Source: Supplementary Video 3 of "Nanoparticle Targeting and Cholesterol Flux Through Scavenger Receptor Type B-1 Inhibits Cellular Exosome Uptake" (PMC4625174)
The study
The authors work with cultured human A375 melanoma cells and a synthetic nanoparticle mimic of high-density lipoprotein (HDL NP) that binds SR-B1, a cholesterol-handling receptor of the plasma membrane found in lipid rafts. They test what the particle does to the receptor, to cholesterol flux and to the uptake of exosomes.

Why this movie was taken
It is the untreated control (no HDL NP), the segmented version of Supplementary Video 1. A375 cells stably express a GFP-SR-B1 fusion protein, shown in grey: bright spots are domains containing the receptor. Red outlines are not a stain; they are drawn by image-analysis software around the domains it detected in each frame, so that size, intensity and movement can be measured. Single panel, live confocal imaging, one frame every 2 s for 2 min (61 frames). No clock or scale bar is printed in the frames, and the pixel size is not given.

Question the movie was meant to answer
In untreated cells, how many GFP-SR-B1 domains are there, how large and bright are they, and how, if at all, do they move over two minutes?

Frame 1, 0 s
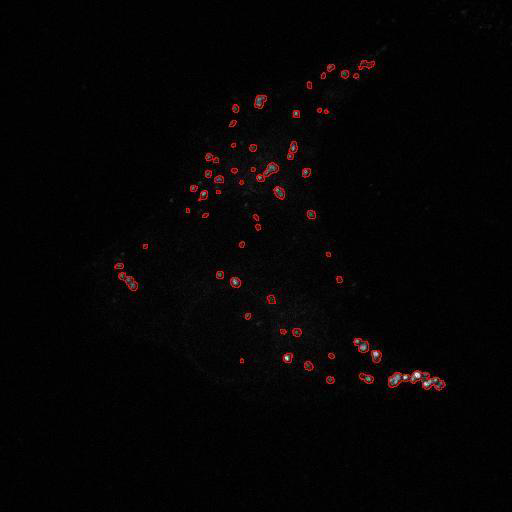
This A375 melanoma cell carries SR-B1, a membrane receptor that docks HDL and lets cholesterol pass between the particle and the cell in either direction. SR-B1 sits in cholesterol-rich lipid rafts, and the study asks how occupying it with an HDL mimic affects the receptor, cholesterol flux and exosome uptake. Here no particle is present, so the movie will show how receptor domains behave when the cell is left alone.

At the start, the cell holds much of its visible GFP-SR-B1 in discrete domains, with only a faint haze between them. The software outlines roughly 60, from barely detectable specks to larger, brighter bodies, and leaves a few dim spots uncounted. The domains spread through a broad, roughly triangular cell and line up toward its extremities. The brightest crowd into the lower right extension, where touching outlines may hide several domains in one. A dim oval in the lower cell body is probably the nucleus.

Many domains probably lie in the plasma membrane, but one optical section cannot exclude endosomes carrying the receptor, particularly among the spots grouped in the upper cell body. Raft nanodomains are typically smaller than the diffraction limit, so each spot may be a cluster or a vesicle. Movement cannot yet be judged.

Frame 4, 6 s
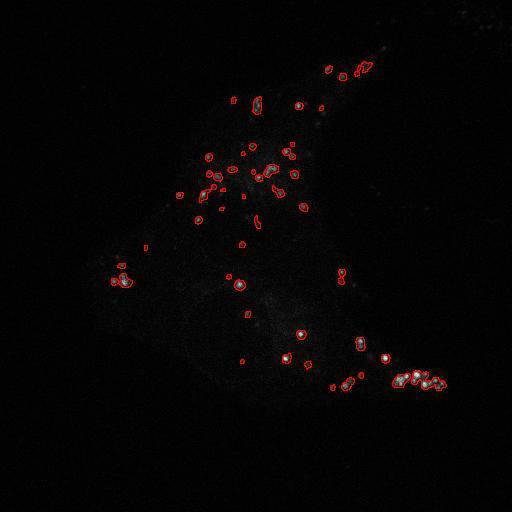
The untreated cell already moves its SR-B1 domains, and different domains behave differently. Near the base of the extension holding the brightest domains, one domain advances inward at each frame, while a bright neighbour holds still for the first 2 s, jumps toward the tip by 4 s, then stops. A spot along the concave edge closes steadily on a nearly stationary one until they almost touch, and another in the upper body heads for the margin. Several domains near the nucleus stay in place, and the crowded tip keeps its arrangement.

Persistent, opposing paths and the stop-and-go jump suggest that motors are hauling receptor-carrying vesicles along microtubules, which would make the movers endosomes rather than surface rafts. That tempers the earlier membrane reading, though fast diffusion within the membrane remains possible.

The outlines fall to roughly 50, but merging contours, weak signals near threshold and drift out of focus could explain this without receptor loss.

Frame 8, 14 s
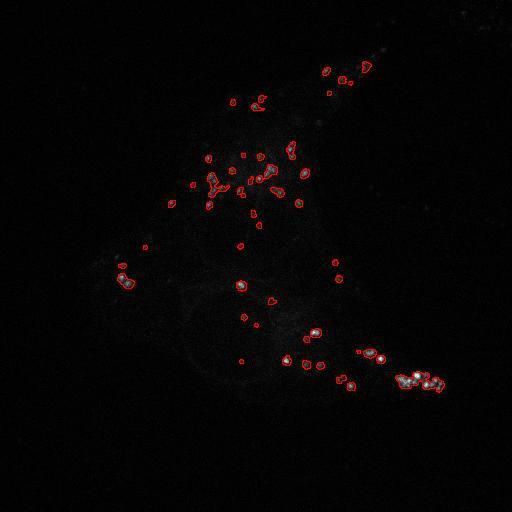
The cell keeps carrying its SR-B1 domains in both directions, and individual carriers change course. A domain at the left side of the upper cell body edges toward the margin until 8 s, then reverses and runs inward to the central group. A bright domain beside the nucleus and another at the base of the bright extension both advance toward the tip, the latter closing on a neighbour that drifts back after 10 s. Sustained runs and a reversal fit endosomes pulled by opposing motors, probably kinesin and dynein, though no marker here identifies vesicles or tracks.

The pair at the concave edge stays together until 10 s, then one leaves, so their meeting did not end in fusion. The large perinuclear domain and crowded tip barely move, perhaps tethered.

The count holds near 50. A bright upper domain disappears after 10 s, probably by leaving focus, though membrane fusion is possible; at least one newly outlined spot by the nucleus was already faintly present, so detection alone alters the tally.

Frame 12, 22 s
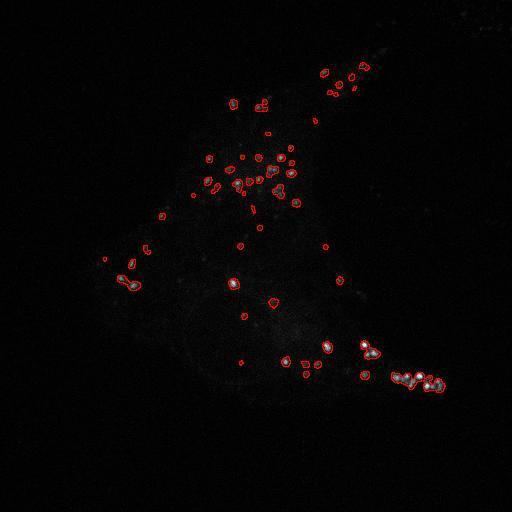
The cell keeps hauling SR-B1 domains in opposite directions, and domains that meet often part again. At the base of the bright extension, two domains close until they share one outline by 16 s, then begin to separate by 22 s, with the brightest now on the nuclear side; it has probably slid past its neighbour, which argues against fusion. The bright domain beside the nucleus speeds up toward the tip, while one at the right of the upper body waits until 18 s, then runs inward.

The domain that left its partner on the concave edge keeps travelling toward the upper body. Such sustained runs after a pause strengthen the case for motor-driven endosomes, though nothing here labels the tracks. The large domain near the nucleus starts creeping sideways after 16 s, so it is not firmly tethered as I suggested.

Outlines rise to about 55, partly as upper-body clusters split and a previously faint spot crosses threshold, so the rise need not mean new receptor.

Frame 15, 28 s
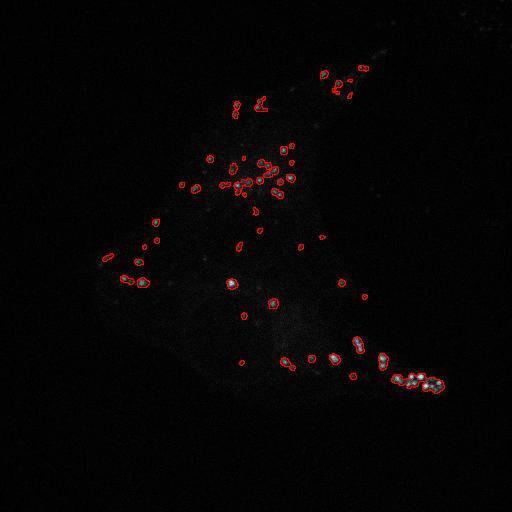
The cell keeps its SR-B1 domains exchanging neighbours, with little sign that contact leads to fusion. At the base of the bright extension, the pair that shared an outline separates by 24 s. One member then appears to join the domain on its nuclear side, while the other moves toward the tip and meets a domain rising from below. Both new pairs still show two intensity peaks, so they are probably separate endosomes crossing paths or briefly docking; each shared outline would inflate the measured domain size.

The bright domain beside the nucleus makes most of its advance between 24 and 26 s, then nearly stops. Another at the left of the upper body speeds up toward the margin after 26 s. Such bursts and pauses fit motors engaging and releasing, though no tracks are labelled.

The large perinuclear domains barely shift, so any restraint on them may be intermittent. Outlines stay near 50 to 55, giving no evidence of net receptor gain or loss.

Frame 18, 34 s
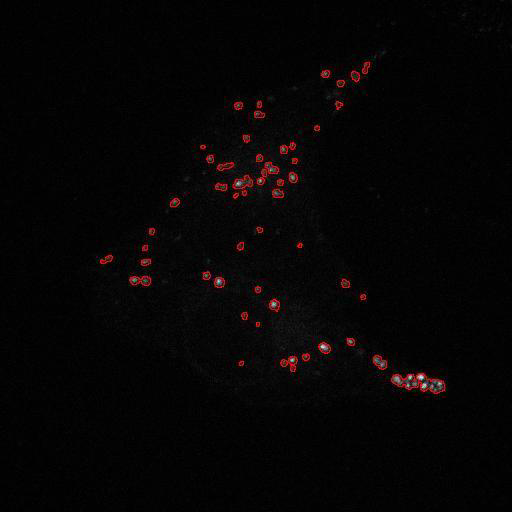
The cell now puts one of its large perinuclear SR-B1 domains into a directed run, so the restraint I suspected there was indeed intermittent. The domain moves toward the broad side of the cell at a nearly even pace until 32 s, then slows. Its neighbour closer to the nucleus stays put but has brightened roughly ninefold since 10 s, most steeply up to 30 s; it probably rose into focus, though receptor gathering there would look the same. Probably a motor team engaged on one cargo only. A small domain appears beside the runner at 34 s; it may have split off or entered focus.

Traffic continues both ways elsewhere. One domain leaves the upper edge and runs inward, slowing after 32 s; another runs down the cell's flank, fastest before 30 s, then stalls.

At the base of the bright extension, one paired body breaks into several outlined parts by 30 s, some then lost from view, supporting docking over fusion. The pair nearer the tip turns but stays together as two peaks, so docking can last at least 6 s. Outlines remain near 50 to 55.

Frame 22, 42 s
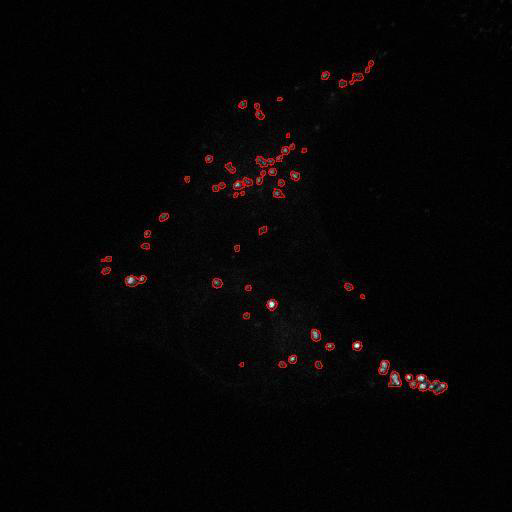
The cell keeps reversing and re-pairing its SR-B1 carriers, and one contact leaves its two members looking unequal. The bright domain beside the nucleus advances toward the tip until 36 s, then turns and travels inward through 42 s, probably because opposing motors took over the same endosome. Just ahead of it, a small spot meets another domain at 38 s, then two bodies part; one heads toward the nucleus while the other holds and brightens.

At the cell's broad side, two similar domains come under one outline by 36 s. They keep two peaks throughout, and by 42 s one is bright and the other small, drawing apart but still close. Their combined signal rises by about 40% between 36 and 42 s, which passing receptor from one to the other cannot produce, so a focus change probably contributes; some exchange remains possible. The small companion of the perinuclear runner reaches it by 36 s and is not seen separately again, so fusion or overlap remains open.

The flank domain that had stalled runs again until 38 s, then stops. The tip stays crowded, though its innermost body pulls clear by 40 s.

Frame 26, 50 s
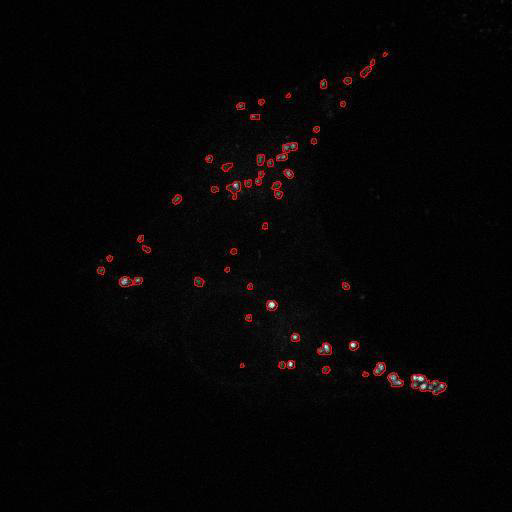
The cell keeps switching its SR-B1 carriers between opposite directions within seconds. The bright domain beside the nucleus travels inward only until 44 s, then turns back toward the tip and by 50 s shares an outline with a dim neighbour. On the outer flank, the carrier that had stopped turns round and runs back toward the upper body until 48 s, then pauses. Near the base of the extension, another bright domain leaps toward the tip by 44 s, and by 48 s a bright body is back near its start. It probably ran out and returned, but a dimmer spot already there could instead have brightened. Repeated reversals fit opposing motors competing on one endosome.

The perinuclear runner resumes its path toward the broad side while its brighter neighbour stays put, so its pause kept its direction. Near the upper extension, one spot runs inward and stops by 48 s as another travels outward.

A faint spot by the nucleus moves tipward, slows and brightens, perhaps entering focus. The tip's innermost body does not go back: it stays separate from the tip through 50 s and instead touches the pair at the extension's base at 44 to 46 s.

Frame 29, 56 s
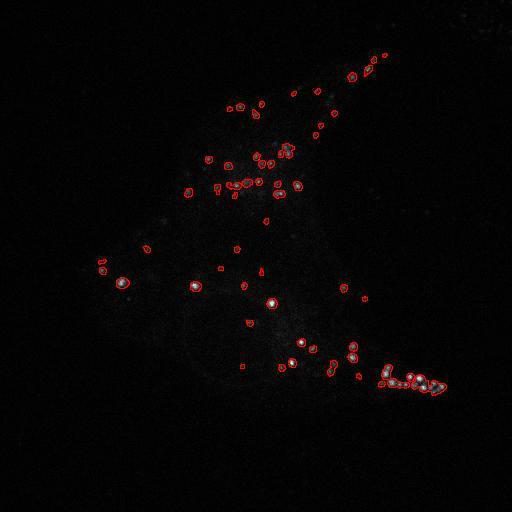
The cell keeps separating docked SR-B1 carriers and sending them opposite ways. The bright domain that shared an outline with a dim neighbour leaves it by 52 s and runs on toward the tip, while the neighbour drifts back toward the nucleus and slows. A small body touching the traveller at 54 s then joins a slow spot on its nuclear side, so it may have split off or been hidden beneath. By 56 s the traveller lies against another bright domain; their brightness ranking flips, so they may have swapped places or focus.

Several carriers start or accelerate after 52 s: two head inward along the upper extension, and one on the outer flank speeds up toward the upper body. These staggered starts suggest local motor engagement rather than whole-cell drift.

A second flank carrier loses its outline at 56 s, yet a faint spot persists along its path. The perinuclear runner brightens, perhaps entering focus. Small bodies now bridge the extension's base and crowded tip.

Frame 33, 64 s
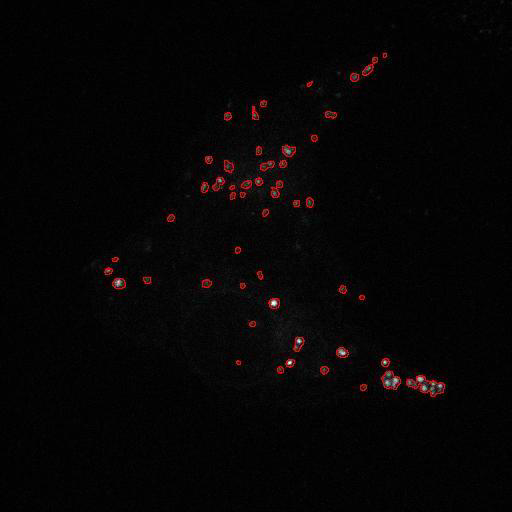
The cell gives its strongest candidate yet for fusion between SR-B1 carriers. The two bright domains that met near the base of the extension share one outline at 58 s, still with two peaks, but form a single compact body by 60 s that travels toward the nucleus through 64 s. They may have fused, or may be overlapping and moving as one below the resolution limit.

Beside the nucleus, a dim domain meets its bright neighbour at 58 s, slides around to its other side and stays close, which looks like docking without fusion.

The perinuclear runner dims abruptly by 58 s, probably leaving focus, then turns back toward its stationary bright neighbour. In the upper body, one domain rushes outward by 58 s, then slows, while another follows, gaining speed after 60 s.

In the bright extension, the bodies bridging base and tip clear by 60 s, and a bright domain separates from the base cluster at 62 s. Outlines fall toward 50, partly through merging.

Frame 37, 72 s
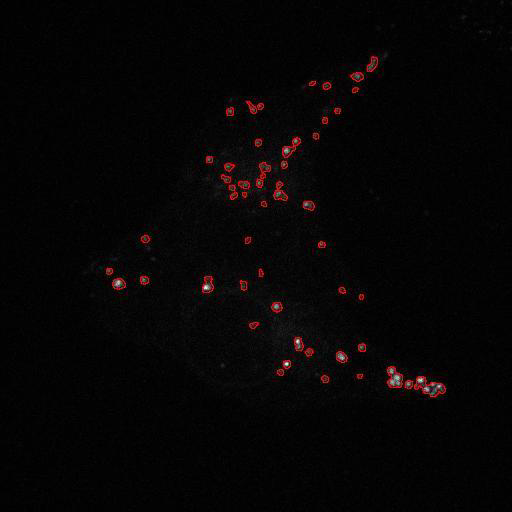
The cell keeps the merged SR-B1 body near the base of the extension in one piece. It travels toward the nucleus until 66 s, reverses, and is back near its 64 s position by 72 s, sometimes elongated but never visibly two. Travelling as one through a reversal strengthens the case for fusion, though two tightly docked endosomes pulled by one motor set would look the same.

By contrast, the docked pair beside the nucleus swivels but keeps two peaks. At the concave edge, two domains meet by 66 s, shift around each other and form one compact body by 72 s, too recently to call fusion.

The domain freed from the base cluster runs inward, slowing and dimming. On the outer flank another runs toward the broad side, pauses at 66 to 68 s, then continues.

The perinuclear runner appears to brighten sharply by 66 s, supporting a focus change rather than receptor loss; its stationary neighbour dims at 72 s, perhaps likewise. Several newly outlined spots in the upper extension were already faintly visible.

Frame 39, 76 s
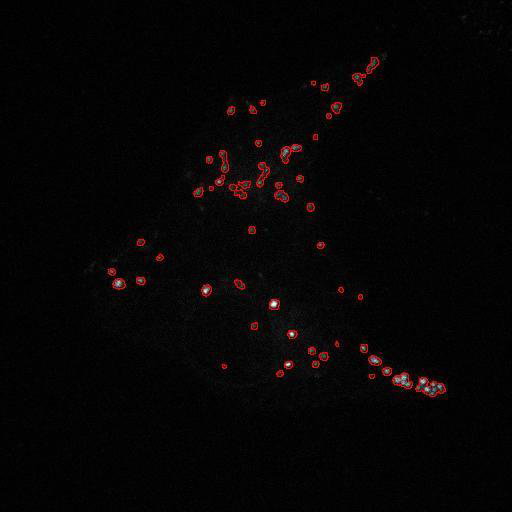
The cell pulls apart two of its SR-B1 pairings while the fusion candidate stays whole. Beside the nucleus, the docked pair separates by 74 s after about 15 s together; its bright member moves inward and its dim partner tipward, so prolonged contact did not mean fusion. At the concave edge, the compact body dims at 74 s as a domain appears ahead of it and runs toward the upper body, so that pair probably only overlapped.

The merged body near the extension's base moves tipward, more than doubling its pace after 74 s. A tiny spot trailing it may have split off, but its combined travel still favours fusion or very tight docking.

The perinuclear runner releases a companion, which runs back toward the nucleus and meets another spot by 76 s. The runner's large neighbour regains its brightness, supporting a focus change rather than receptor loss. A dim spot nearby loses its outline yet remains faintly visible, so the count still partly tracks the detection threshold.

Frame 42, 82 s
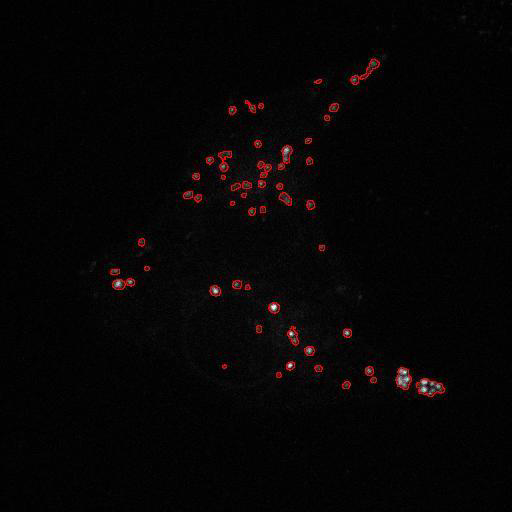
The cell delivers its fusion candidate, the merged SR-B1 body, to the cluster at the base of the bright extension. The body reaches the cluster by 78 s and shares its outline through 82 s, so it can no longer be followed alone and the fusion question stays open. Two neighbours leave the other way: one runs steadily inward, while another passes the arriving body by 78 s and follows at an even pace. Opposite traffic in one narrow process argues against whole-cell drift and fits motor-driven endosomes, though their tracks are unlabelled.

Beside the nucleus, a dim domain runs to the bright one, makes contact by 80 s and stays as a second peak, probably docked. Two others nearby touch at 80 s and part by 82 s. The perinuclear runner's companion separates from the spot it met, moves back toward the runner by 78 s, pauses, then turns back after 80 s.

Two small spots along the concave side hold still until 80 s, then lose their outlines while leaving faint signal, again a threshold effect.

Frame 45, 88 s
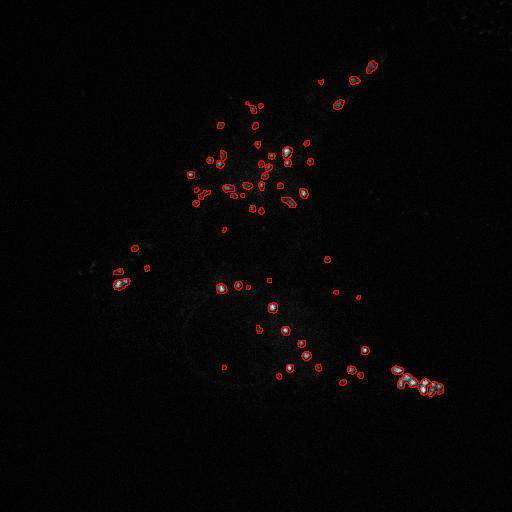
The cell opens up the SR-B1 cluster at the base of the bright extension. The compact group stretches toward the tip from 84 s, and by 88 s one bright body stands clear on its nuclear side. It could be the earlier fusion candidate or another member, but its separation shows that at least part of this cluster was docked carriers.

The docking I called beside the nucleus was brief: the dim partner leaves by 84 s, slides to the next domain and then slows. Farther along, a bright domain waits until 84 s, jumps tipward by 86 s and slows, while a domain and its small companion run inward past it. On the concave edge, two carriers depart in opposite directions, mostly after 86 s. These starts and stops again fit motors engaging individual endosomes.

In the upper extension, two domains form one body by 84 s that edges outward; fusion or overlap is possible. Outlines near 60 partly reflect splitting and faint spots crossing threshold.

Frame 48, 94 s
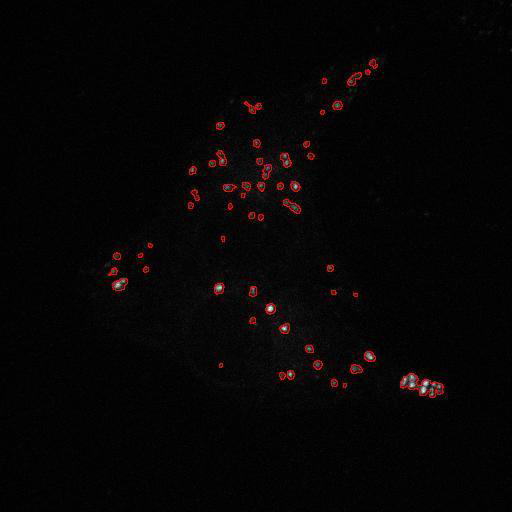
The cell sends the bright SR-B1 body that had pulled clear of the cluster at the base of the extension on toward the nucleus, and the remaining cluster stays tightly packed. This carrier advances modestly until 92 s, then probably leaps by 94 s; its smaller neighbour apparently moves aside to join a domain below, though the bright body could instead have merged with it. A slow start followed by a burst fits motors engaging a docked endosome.

Farther inward, a domain runs tipward by 90 s onto another, leaving one compact, brighter body that holds still through 94 s. That makes a new fusion candidate, with overlap still possible. A neighbour waits until 92 s before heading tipward.

In the upper extension, the outermost body divides by 92 s and one part appears to run inward to the next domain. The body that formed by 84 s is a different one, lying closer to the cell body; it stays compact through 94 s, so fusion remains possible there.

Outlines fall to about 55, partly through pairing.

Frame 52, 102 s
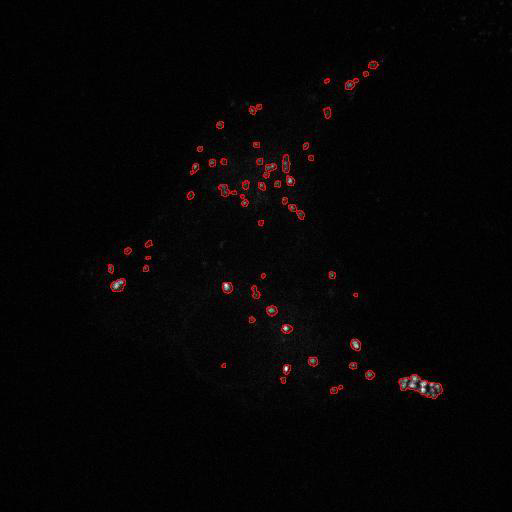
The cell runs opposing SR-B1 traffic through the base of the bright extension, with a direct delivery to the crowded tip. A small domain runs tipward at every frame, gradually slowing, and reaches the tip's inner edge by 100 s; by 102 s it is no longer separate, so it probably docked there. Another overtakes a stationary neighbour and makes its longest step after 100 s. A third runs tipward from 96 s but stops by 100 s.

The bright body that had pulled clear of the base cluster goes inward, back tipward by 98 s, then inward again. It stays compact while neighbours pass, as expected if opposing motors trade control of one endosome.

In the upper extension, the body that formed by 84 s dims and shows two faint parts at 100 s, then one elongated outline at 102 s, so its two members had probably only overlapped.

Beside the nucleus, a touching pair swivels but keeps two peaks, so docking persists without fusion. A bright perinuclear domain dims in place at 100 s without visible splitting, probably a focus change, while another creeps tipward after 96 s. Outlines stay near 50 to 55, with the tip now under one contour.

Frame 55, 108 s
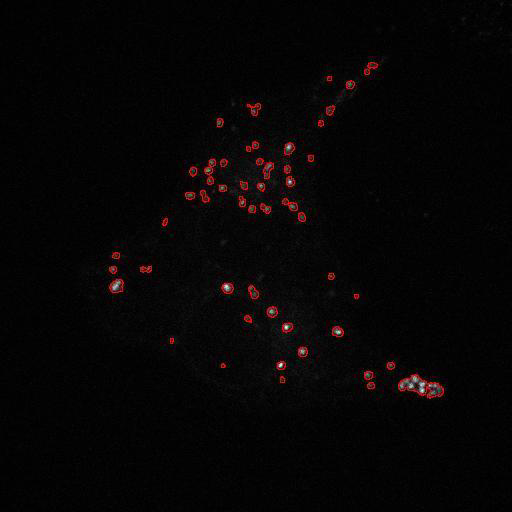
The cell sustains the bright SR-B1 body's inward run at the base of the bright extension while sending two smaller carriers past it toward the tip. The bright body slows after 106 s but stays compact. One carrier speeds up between 104 and 106 s, then stops short of the crowded tip. The other gathers pace and reaches a nearly stationary domain at 108 s. With a parked domain between opposing runs, independent motor control of endosomes fits better than cell drift.

The touching perinuclear pair parts as its bright member creeps away from its nearly fixed partner, so that docking was reversible too.

In the upper body, a small domain moves in and is lost beside an elongated body by 106 s; a compact, brighter body stands there, with a dim part left behind. Fusion, overlap and a focus change all remain possible.

The tip's contour splits without clear rearrangement, and outlines stay near 55, so the receptor-domain population shows no clear net change.

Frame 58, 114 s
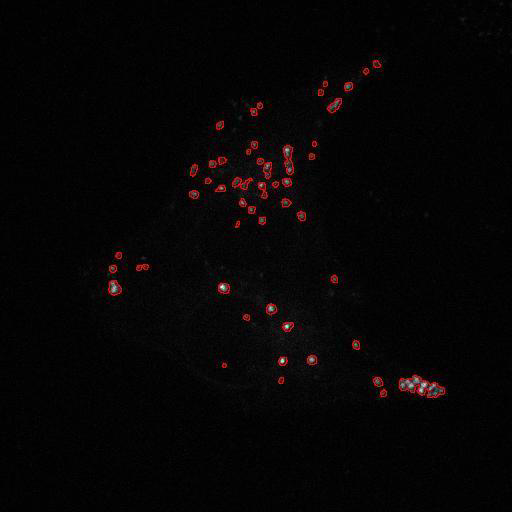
The cell turns back a carrier that had stopped short of the crowded tip and sends it inward with growing speed, while the bright SR-B1 body I had been following drops out of view. That body shifts slightly and elongates by 110 s, then is gone by 112 s with no haze left around it. It probably left the focal plane; fusion with the plasma membrane is possible, but no spreading signal supports it.

The inward carrier lengthens its stride at every frame, so one carrier has reversed without ever joining the tip. Its neighbour goes inward until 110 s and then turns tipward, as opposing motors on separate endosomes would allow. Nearer the nucleus, one bright domain waits until 110 s, jumps tipward by 112 s and stops, while two beside it hold still.

A faint spot above the nucleus becomes detectable and runs toward the upper body, slowing. There, two touching domains become one compact body by 114 s, too recently to call fusion. A dim perinuclear pair separates, then loses its outlines. The count stays near 55, so losses and detections roughly balance.

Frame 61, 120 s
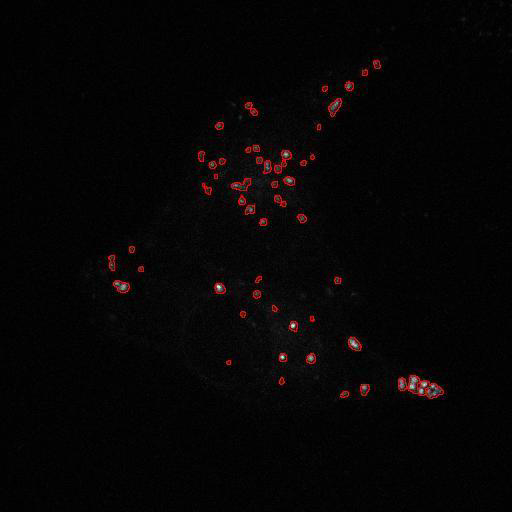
The cell ends the two minutes still reversing its SR-B1 carriers and re-forming their contacts. The carrier that turned back short of the tip runs inward until 116 s. A much brighter, elongated body occupies its place at 118 s, almost exactly where the lost bright body was last seen, and moves back tipward by 120 s. The bright body lost at 112 s may have returned to focus and docked with the carrier, which would weaken the membrane-fusion alternative, though their identities are uncertain.

Two small carriers nearer the tip meet by 116 s, separate, and run in file toward the nucleus. A perinuclear domain fades in place at every frame without a surrounding haze, probably sinking out of focus. In the upper body, an elongated pair separates into one bright body and dimmer parts, again favouring docking.

Outlines remain near 50, so this untreated cell shows no clear net receptor change. Its domains mix parked bodies with stop-and-go, two-way traffic, most consistent with motor-driven endosomes, although surface rafts cannot be excluded without vesicle or track markers.

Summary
SR-B1 docks HDL at the plasma membrane and passes cholesterol between particle and cell. In this untreated melanoma cell, much of the visible GFP-SR-B1 sits in discrete bodies that move independently while the cell's outline and the overall receptor layout hardly change. From 0 to 14 s, some bodies run steadily, some reverse and others stay parked. By 34 s a perinuclear body that had barely moved is on a directed run. Its neighbour never travels, but brightens severalfold by 30 s and fades by 120 s, probably through focus. Contacts form and break throughout: one pair beside the nucleus stays docked for about 15 s, then parts by 74 s. Two bright bodies become one compact body at 60 s and travel together until they join a cluster at 78 s, so fusion is possible but unproven. Opposite traffic continues through the bright extension to 120 s while its tip stays crowded. Motors hauling endosomes along microtubules explain this best, though neither is labelled. In endothelial cells, a GFP-tagged SR-BI lay mainly at the surface and overlapped endosomes mostly when lipoprotein was added (PMC11585690), so the identity here needs a marker.

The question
The movie answers partly. The software outlines roughly 60 domains at 0 s and about 50 to 60 thereafter, but merging, focus and threshold all shift the tally. Counting intensity peaks instead gives 55 to 68 per frame with no trend, and their total signal stays within about 10%. Domains range from specks to bodies several times wider. The brightest lie mainly in the extension, with a few near the nucleus and, from 42 s, on the broad side. Absolute size and speed cannot be given without a pixel size, and shared outlines inflate area. Movement is clear and mixed: in a typical 2 s step, half the domains shift less than about a sixth of a typical outline's width, while one in ten moves more than half a width. The same measurement in the paper's HDL NP-treated movie finds large steps about half as long, so the jumps here are not tracking noise. Whether domains are surface rafts or endosomes remains unresolved.

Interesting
First, the extension's tip stays crowded while its innermost body pulls clear (40 s), one carrier arrives (100 s) and another turns back just short of it (108–114 s). It may be a holding site where microtubules end. I am moderately sure of the crowding but not of its role. Photoactivating receptor there, with EEA1 or Rab7 and EB3 labelled, would test this.

Second, two similar domains on the broad side share an outline by 36 s, keep two peaks, and by 42 s are one bright and one small. The bright one can be followed without a gap to 120 s. The pair's combined signal rises by about 40%, so receptor passing between them cannot be the whole story and focus probably contributes. Confidence in any exchange is low. Fast volumetric imaging with two-colour SR-B1 could show it.

Third, one body can reverse within seconds, as beside the nucleus at 36–50 s, suggesting kinesin and dynein compete on one cargo. Purified dynein and kinesin-3 on vesicles reproduce such runs, pauses and reversals (PMC10662051). I am fairly sure of the reversals but less sure of the motors. Nocodazole or dynein inhibition, with labelled microtubules, would test it.

